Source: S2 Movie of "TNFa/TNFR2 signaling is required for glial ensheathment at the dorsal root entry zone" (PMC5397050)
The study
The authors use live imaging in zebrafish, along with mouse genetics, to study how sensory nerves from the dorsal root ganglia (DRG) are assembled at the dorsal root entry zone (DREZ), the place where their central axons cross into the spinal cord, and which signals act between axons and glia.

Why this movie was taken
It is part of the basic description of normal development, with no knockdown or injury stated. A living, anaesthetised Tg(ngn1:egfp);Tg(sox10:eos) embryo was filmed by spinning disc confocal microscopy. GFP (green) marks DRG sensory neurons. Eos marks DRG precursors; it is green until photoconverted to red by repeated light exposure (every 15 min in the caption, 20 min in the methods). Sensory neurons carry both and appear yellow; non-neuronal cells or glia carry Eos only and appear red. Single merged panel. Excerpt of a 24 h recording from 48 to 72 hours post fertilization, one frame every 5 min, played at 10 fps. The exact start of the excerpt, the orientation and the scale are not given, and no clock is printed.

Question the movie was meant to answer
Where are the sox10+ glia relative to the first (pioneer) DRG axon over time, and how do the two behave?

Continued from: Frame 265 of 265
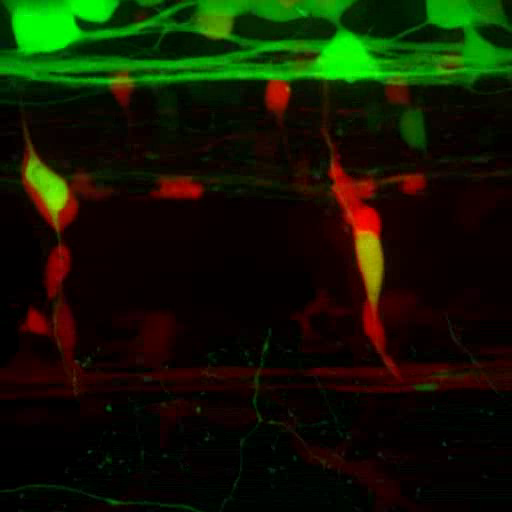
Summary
A DRG sensory neuron connects body and spinal cord by growing a peripheral process ventrally and a pioneer central axon dorsally, in close contact with sox10+ precursors or glia. Times are from the excerpt's start. At about 1 h 50 min a ventral sox10+ cell divides, and its daughters form a chain below the neuron. By about 4.5 h one GFP-rich cell is spindle-shaped beside an Eos-weighted neighbour. Its peripheral process becomes traceable along the chain between 6 and 7.5 h and reaches the lateral line level at about 12 h, while until about 9.5 h its dorsal end only probes. Between 9.5 and 11 h the dorsal end becomes a growth cone, which forks by about 12 h, seems to touch the dorsal tract with fine protrusions at about 12.7-13 h, compacts by 14 h and meets the tract on a broad front at about 15 h. It then narrows into a lasting column, as expected of a stabilised contact. Sox10+ membrane follows partway, draws back slightly and settles at the axon's base. From about 14.3 h the soma moves ventrally, with a pause at about 17-19 h, and glial candidates occupy the space between it and the cord by 22 h.

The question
The sox10+ glial candidates stay beside or behind the pioneer growth cone. Before outgrowth they flank the soma without passing its tip (frame 114). During outgrowth they remain at the neck, apart from a brief probe (frames 134-169). When the axon reaches the tract they cover about half of it (frame 188), and they later settle near its base (frames 227-265), without reaching the tract in the 7 h after contact. The axon therefore arrives first, and glia follow only partway. Later work on nine ganglia also found axon contact with the DREZ before glia, which arrived about 146 min later (PMC6362287). The movie answers the question partly. The order is clear for this axon, but merged projections do not prove entry into the cord, glial identity or wrapping, and Eos in the axon and in a nearby cord cell blurs the glial front. Function was not tested.

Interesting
1. The soma moves away from the cord while Eos-weighted cells come to cap it dorsally. The movement starts about 30-45 min before the axon's broad contact with the tract, and the neighbouring ganglion's soma stays at the cord although its axon also reaches the tract. Glia might push it, or peripheral tension might pull it. The movement is clear; the cause is a guess. Separate membrane labels, laser cutting of the peripheral process and glial ablation would test this.

2. The peripheral process becomes traceable hours before the central axon forms and runs along recently divided sox10+ daughters, which may act as its substrate. I am fairly sure of the order, less so of the substrate role, because Eos could hide early neurites. A neuron-only membrane marker, with ablation or blocked division of the precursor, would test it.

3. Beside the neuron, a sox10+ body at the cord's ventral edge resolves into two cells at about 7.3 h. One apparently leaves along the cord at about 12 h, and a cell migrates back toward the axon at 14.5-15.5 h, as the axon reaches the tract; both then stay near it for hours. Oligodendrocyte precursors are known to migrate toward these axons as they enter, but then to move on dorsally (PMC9207214), which these cells do not do here. Migration is clear; division, identity and attraction are uncertain. An olig2 reporter and axon ablation would test them.

